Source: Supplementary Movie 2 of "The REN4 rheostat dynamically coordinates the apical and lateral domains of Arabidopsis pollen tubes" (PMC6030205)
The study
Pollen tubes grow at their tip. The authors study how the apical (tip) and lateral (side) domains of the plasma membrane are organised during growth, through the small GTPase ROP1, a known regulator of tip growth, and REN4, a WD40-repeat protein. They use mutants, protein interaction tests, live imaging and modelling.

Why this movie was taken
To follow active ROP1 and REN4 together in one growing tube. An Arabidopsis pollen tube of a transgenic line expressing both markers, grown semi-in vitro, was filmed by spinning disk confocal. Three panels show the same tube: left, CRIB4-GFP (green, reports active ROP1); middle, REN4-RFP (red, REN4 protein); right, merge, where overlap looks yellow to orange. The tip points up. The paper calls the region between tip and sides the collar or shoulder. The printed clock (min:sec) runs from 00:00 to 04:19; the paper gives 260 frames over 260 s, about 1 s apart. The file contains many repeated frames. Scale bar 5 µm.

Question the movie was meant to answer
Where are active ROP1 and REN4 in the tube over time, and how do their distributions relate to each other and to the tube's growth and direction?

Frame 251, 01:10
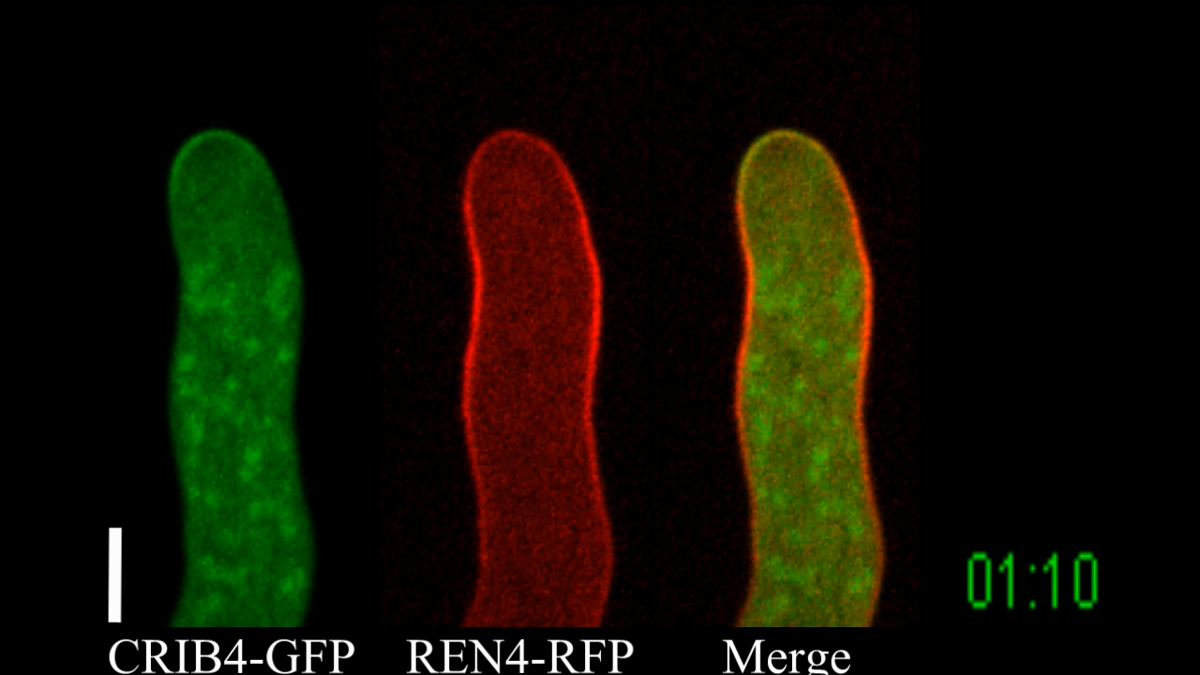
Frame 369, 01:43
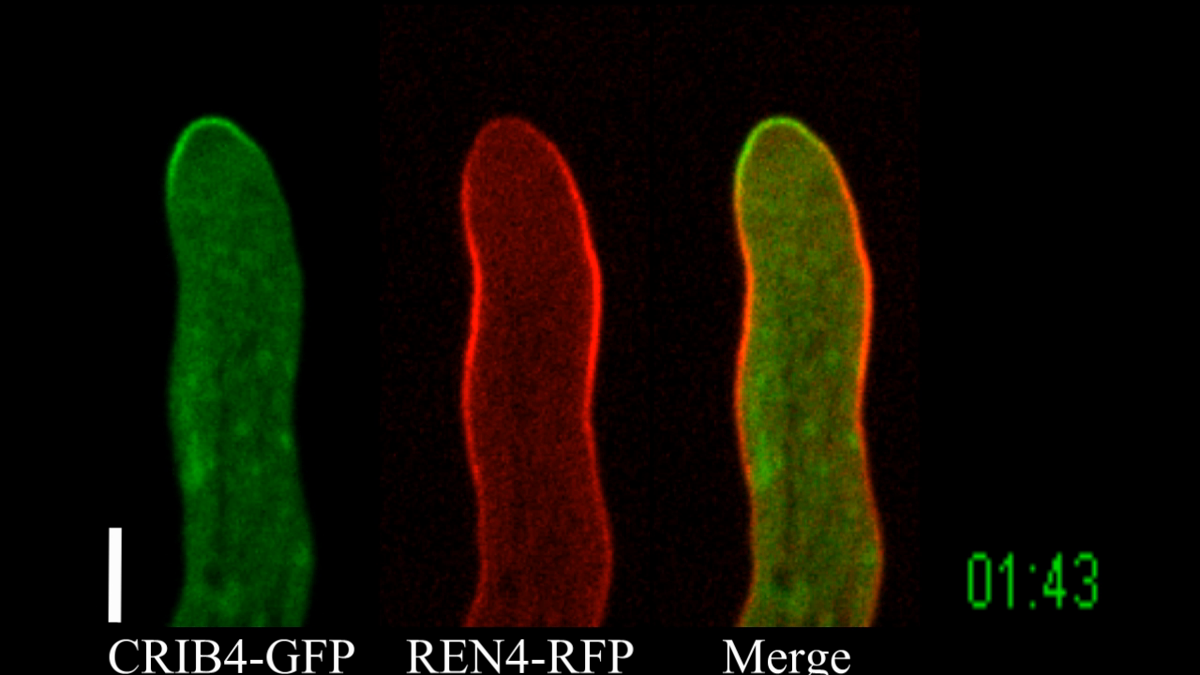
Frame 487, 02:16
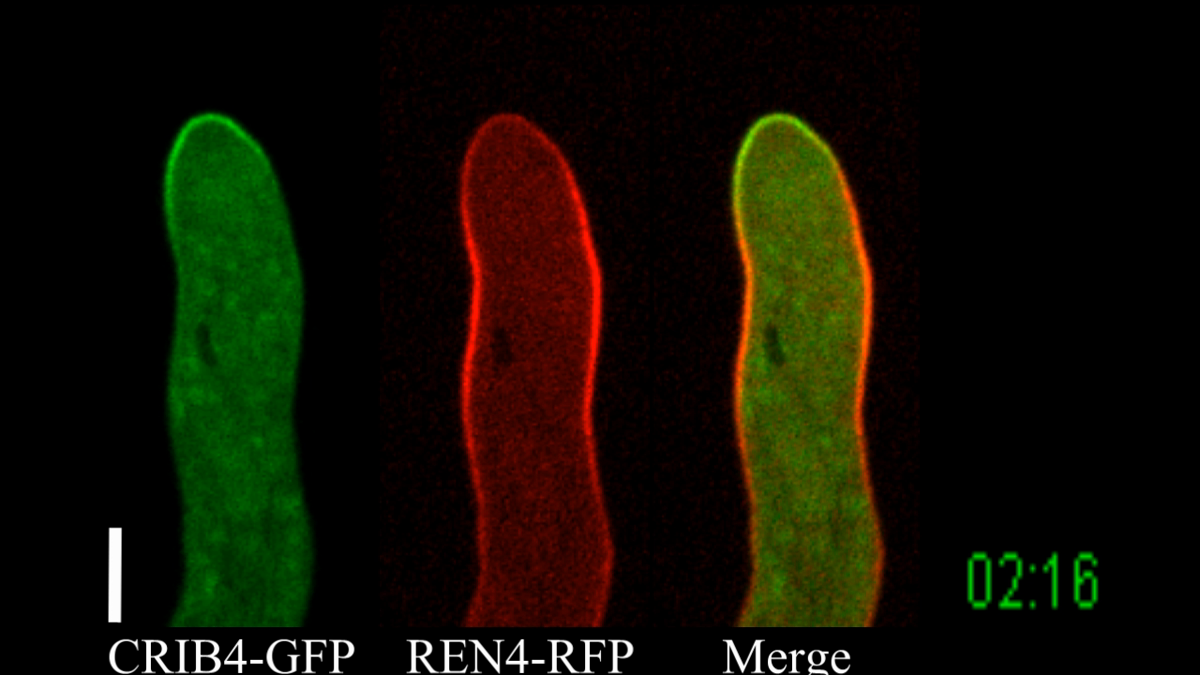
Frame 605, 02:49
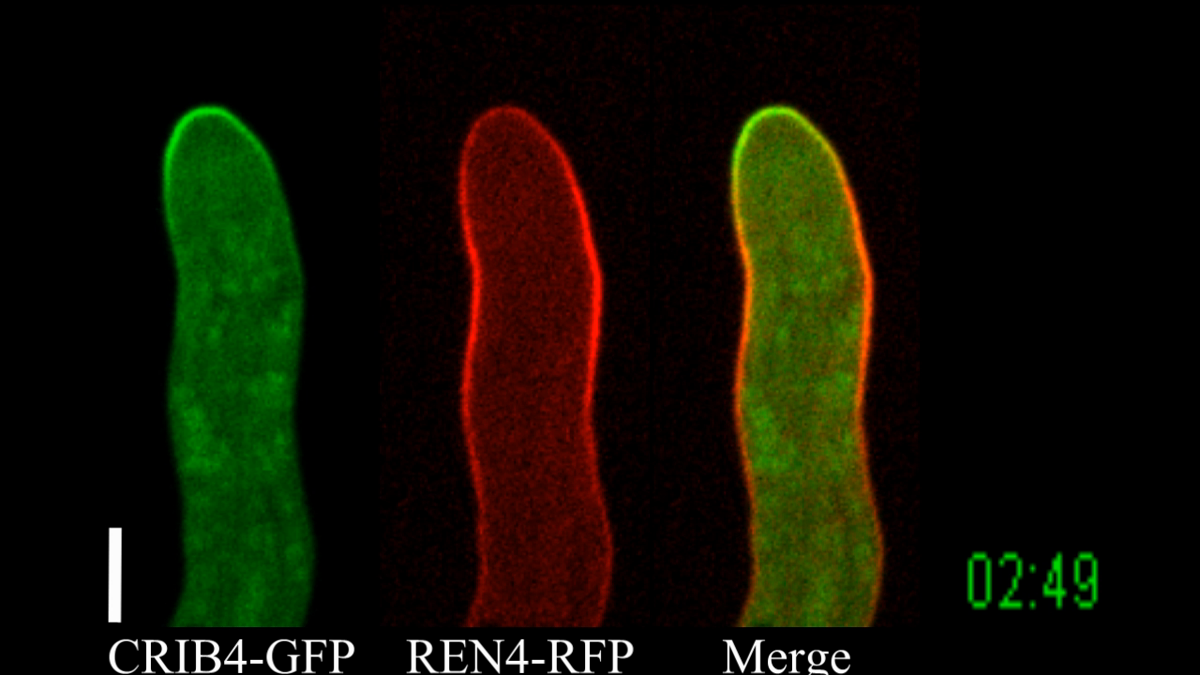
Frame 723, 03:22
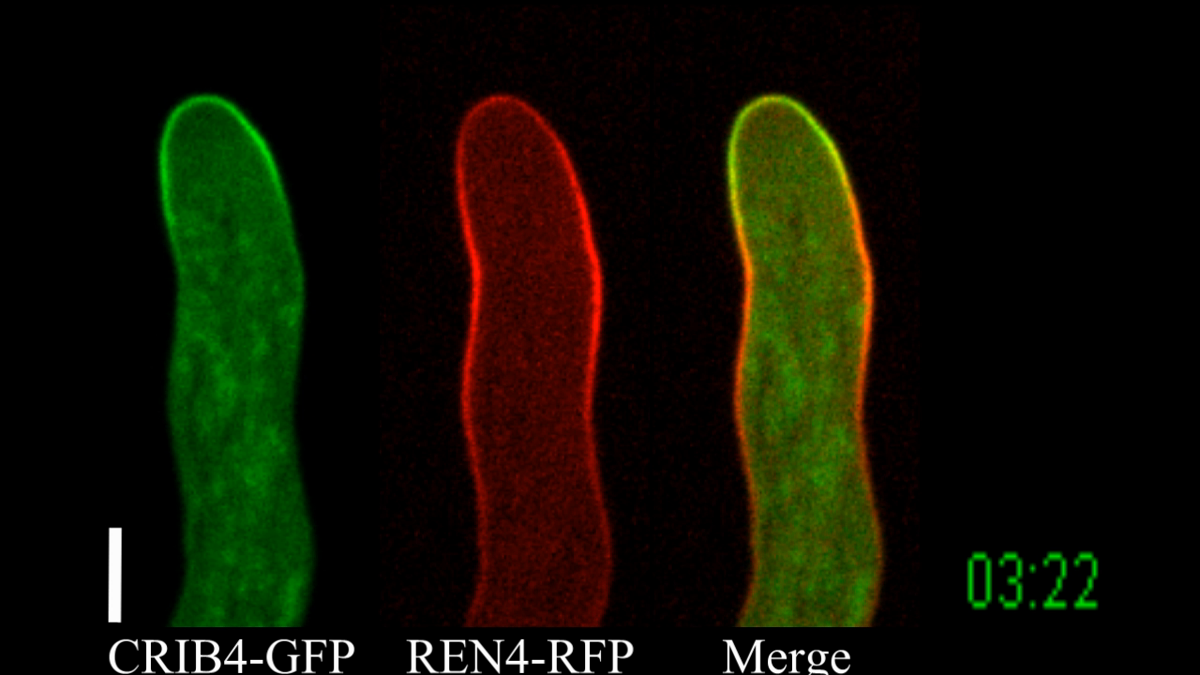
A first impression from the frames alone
REN4 repeatedly enters the apex together with active ROP1 and leaves within seconds. Seen: REN4 closes into a continuous apical rim at 01:10, 03:05 and 03:20, overlapping CRIB4 in the merge, while the apex is nearly REN4-free at 01:51, 02:43 and 03:12. The flank lining stays bright throughout. The background's apical/lateral split would suggest mutual exclusion. Inference: REN4 is probably recruited by active ROP1 or by the same membrane delivery, then removed together with it, fitting a delayed negative feedback. Loss within about 3-5 s at almost no expansion rules out simple dilution.

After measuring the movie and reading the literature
Tip protein REN4 pulses about every ten seconds
When this Arabidopsis pollen tube nearly stopped growing, the side-membrane protein REN4 flashed onto the tip 15 times, 7 to 15 seconds apart, each time with active ROP1; the paper reports the joint visit and removal, but REN4 did not trail ROP1 as the paper's sequence says.

REN4 lines the sides of a growing pollen tube and is mostly kept off the tip, where active ROP1 sits. The first reader saw REN4 sometimes close over the tip and vanish. That is real, and more regular than stills could show.

What is not tested comes first: only one tube carries both markers, there is no inert membrane marker, and no cause was manipulated.

In 260 true frames the tip has no REN4 rim during fast growth. From 66 to 228 s, as growth nearly stops, REN4 flashes onto the tip 15 times, 7 to 15 s apart, each about 5 s wide and half lost in 2.3 s; it stops when growth resumes. All 15 coincide with a rise in active ROP1. A second tube, labelled for clathrin instead of ROP1, shows seven REN4 pulses 5-9 s apart. Bleed-through fails: at one CRIB4 level REN4 ranges from nothing to strong, and a single-label REN4-GFP tube also visits the tip. Focus fails: the CRIB4 rim usually remains, equally sharp, when REN4 is gone. Dilution is too slow. The steady flank is clipped by the display and proves nothing.

The interpretation is weaker. Joint removal is seen; recruitment by ROP1 is not. At the apex the order is unresolved (3 CRIB4 later, 4 earlier, 8 tied). Away from it the order is clear: REN4 reaches the shoulder about 1 s after the apex, never before it, while ROP1 spreads outward and peaks there about 3 s after REN4, in 15 of 15 pulses on the left and 14 of 14 on the right. In the clathrin tube REN4 is likewise never earlier at the shoulder (7 of 7). So REN4 neither trails ROP1 nor creeps in from the sides. The paper's supplement also shows CRIB4 stripes in the ren4-1 mutant, so REN4 does not look necessary for the ROP1 rhythm; my own attempt to measure that from Movies 4 and 5 failed in wild type as well and decides nothing. I favour a shared driver; calcium spikes of arrested tubes (PMC5853864) are an untested candidate, and pulsed membrane delivery remains open.

The paper reports the core: periodic entry in slow growth, overlap, joint removal. Its kymograph of this movie shows the beads, unmentioned in what I read, and it states ROP1 first and collar first. The pulse train and its order are the added part, for one tube. Simultaneous cameras with a membrane marker and a calcium reporter would decide it.

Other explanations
(1) REN4 recruited by active ROP1 (reader; paper caption 'CRIB4 ... followed by' REN4), about 28%. For: REN4 binds GTP-ROP1 (Fig. 3b), one-to-one pulses, zero lag at the apex is compatible with very fast binding. Against: REN4 precedes CRIB4 at the shoulder in every pulse timed, variable ratio. A slow CRIB4 reporter could explain it only if it were slower at the shoulder than at the apex.
(2) Pulsed bulk membrane delivery or folding, about 12%. Untested. Against: in Movie 3 CLC1-GFP does not rise with REN4 (r = -0.39 at lag 0), but CLC1 is not an inert marker.
(3) Focus or tip wobble, under 3%: CRIB4 rim stays when REN4 is gone (mean excess 59 against 92; lowest 9, so some frames are weak in both), outer edge 3.6 against 3.3 px.
(4) Bleed-through, under 2%: at CRIB4 excess 45-65 REN4 runs from -7 to 77; interior texture correlation is small but not zero (r = 0.11); single-label REN4-GFP visits the apex.
(5) Dilution by growth: rejected (half-loss 2.3 s at 0.14-0.36 px/s).

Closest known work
Nearest: PMC6030205 (source, opened). Same: joint arrival, overlap, joint loss, slow phase only. Different: its order (ROP1 first, collar first) and no timed train of REN4 pulses in the passages read. Left as new: 7-15 s REN4 pulse train, apex-first, ahead of CRIB4 at the shoulders.
PMC5853864 (Damineli 2017, opened by passages): Arabidopsis tubes show high-frequency tip calcium spikes on growth arrest and none in steady growth, with drifting period; no ROP1 or REN4.
PMC5698331 (Luo 2017, opened by passages): CRIB4 reporter and ROP1 feedback model; no REN4. It lists Hwang 2005, oscillatory ROP activation leading growth (not opened).
PMC7464287 (fission yeast Cdc42 oscillations) and PMC6092427 (lily oscillator): abstract openings only.

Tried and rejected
Rim measures of checks (tip cropped) and 10 (depth window off the membrane) replaced; first Movie 3 crop redone in a check. Within-cycle tip speed (leads REN4 by 3 s, r up to 0.86) not used: the edge moves with rim brightness and gives negative speeds. Interior-red anticorrelation (r = -0.83) is built into the measure. CRIB4 rhythm in Movies 4 and 5: measured, inconclusive in both. Two bad frames near 18-21 s lie outside the pulses. The search found no paper on REN4 pulses, but it covers only titles and abstracts of open papers.

